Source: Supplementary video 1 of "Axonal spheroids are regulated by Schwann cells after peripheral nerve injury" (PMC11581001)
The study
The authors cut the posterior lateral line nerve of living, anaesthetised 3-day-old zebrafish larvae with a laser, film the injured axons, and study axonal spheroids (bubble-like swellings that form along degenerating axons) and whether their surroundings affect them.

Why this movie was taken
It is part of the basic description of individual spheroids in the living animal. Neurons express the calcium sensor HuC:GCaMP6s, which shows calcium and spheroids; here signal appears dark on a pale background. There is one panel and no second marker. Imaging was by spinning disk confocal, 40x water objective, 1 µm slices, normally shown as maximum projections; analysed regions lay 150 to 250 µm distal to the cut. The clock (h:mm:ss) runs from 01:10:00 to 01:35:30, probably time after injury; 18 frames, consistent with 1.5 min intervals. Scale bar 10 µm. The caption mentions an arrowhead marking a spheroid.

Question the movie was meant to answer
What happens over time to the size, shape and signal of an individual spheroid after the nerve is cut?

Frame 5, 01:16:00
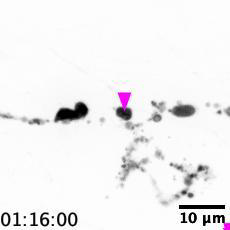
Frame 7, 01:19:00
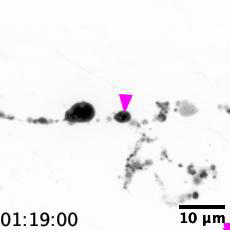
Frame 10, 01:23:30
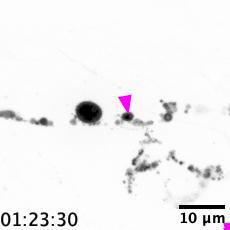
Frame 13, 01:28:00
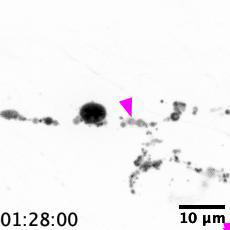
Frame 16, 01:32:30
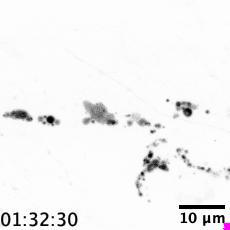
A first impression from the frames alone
Two neighbouring spheroids fail by opposite volume paths: one shrinks before paling, the other swells, holds and pales at nearly constant area. Seen: the marked spheroid contracts between 01:20:30 and 01:23:30 with its core still dense, then pales. The large neighbour merges its lobes, swells until about 01:20:30, stays dense until about 01:29:30, then pales before it breaks. Known: injured cultured axons can form spheroids that enlarge and rupture (PMC7508847). Inference: swelling and rupture may be only one route. A second route would be gradual loss of cytoplasm by shedding or nibbling, because water loss alone should have concentrated the reporter in the shrinking spheroid. This matters because both spheroids come from the same nerve stretch and the same injury.

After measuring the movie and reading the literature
Neighbouring axon swellings vanish in different ways
Along one cut fish nerve, one axon swelling shrank before it faded while two larger neighbours faded at closer to full size, which matches the distinct fates the source paper already describes and counts.

When a nerve is cut, the stranded axons bead up into spheroids and then disappear. The first reader noticed two neighbours ending differently. The difference is real, in one movie and three spheroids: one shrinks before fading, two fade with much less change of area.

The marked spheroid keeps an area near 5.8 µm² until 01:20:30 and halves to 2.9 µm² by 01:23:30 while mean grey changes little (202 to 194); it then fades (139, 98, 72). A fixed threshold and a convex hull also halve, and arrowhead cover is steady. A fixed central disc dims somewhat earlier (208 to 184), so constancy of grey is approximate. Neighbouring beads stay sharp, and the authors' orthogonal view keeps this spheroid within the stack.

For the large neighbour, 'swells' is too strong. Area rises about 17% while two lobes merge, then stays near 20-21.5 µm² until frame 13. Its signal rises about 10%, so some true growth is possible, but most of its core is clipped. It pales in frames 14-16 with about 20% loss of area and breaks up. A cleaner contrast was missed: the right-hand spheroid fades with its area going from 10.5 to 9.6 µm² while its peak falls from 196 to 79.

The mechanism, rupture for one and gradual cytoplasm loss for the other, is untested here. Near-constant grey argues against simple concentration by water loss, but calcium, blur and clipping could hide it. Supplementary Figure 3 shows cytosolic DsRed following the same fates, which supports cytoplasm loss without proving shedding.

The paper already has this. Figure 2 shows this same object with a kymograph. The authors define shrinking, breakdown and uniform disappearance, report 64% for the first two together and 33% for the last in 148 spheroids, see no obvious relation to size, location or intensity, and propose trogocytosis or calcium buffering versus rupture or engulfment. Schwann-cell ablation shifts the balance toward uniform disappearance, and the model figure draws that fate as enlargement then vanishing. Permeable or bursting swellings are established in culture.

My test for two classes in other movies failed: area ratios ran continuously and tracks were contaminated by merging, and shrinking-type tracks appeared with Schwann cells ablated too. What remains is a small descriptive addition, paired traces for three neighbours and a hint that shrinkage and fading can follow each other in one spheroid. I score it low: an observation, largely correct, of a reported phenomenon.

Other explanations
1) Marked spheroid leaves focus or rotates: 0.03. The authors' orthogonal view at 1:31 keeps it inside the stack, projections are used, other puncta stay sharp. 2) Arrowhead occlusion or display scaling: 0.03; steady occlusion, and three area measures agree. 3) Water loss with simultaneous calcium fall keeping grey constant: 0.25, not excluded. 4) Blur and clipping hide a real rise in concentration: 0.15-0.2, not excluded. 5) The neighbour's 'swelling' is mainly lobe merging and rounding: 0.6; for: area growth is nearly confined to f5-f7; against: integrated signal rises about 10%. 6) A continuum instead of two classes: cannot be decided from three objects; the marked one shrinks and then fades and the large one fades and then fragments, which favours overlap, and the paper itself pools shrinking with breakdown because they were hard to separate.

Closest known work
Nearest: PMC11581001 (opened): same movie, same fates, counts and mechanism proposals; what is left is only paired traces for three spheroids in one field. PMC7508847 (opened): cultured sympathetic axons; spheroids grow and become dextran-permeable, more dependent on time than on size; no shrinking route in the passages read. PMC8612704 (passages opened): cultured DRG axon swellings retain GFP, then are interpreted to burst and lose it; matches the fading route. PMC5296955 (passages opened): plaque-associated axonal dystrophies in Alzheimer-model mice grow, decrease and disappear, over days. PMC9729106 (abstract only): spheroids around plaques.

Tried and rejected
Arrowhead occlusion, clipping, bleaching and focus loss were checked and do not explain the marked spheroid's area loss. Transfer of lost signal to adjacent puncta: ring signal rises 231 -> 439 in f8-f10, but the ring moves with the object and expands inward as the core shrinks, and includes pre-existing puncta, so it is not used as evidence of shedding. Two-class test by tracking in media-2, 3, 6, 7: last-to-maximum area ratios run from about 0.1 to 1 with no visible gap, which speaks against two clean classes as far as it goes, but clipping, merging and track swaps make it uninformative.

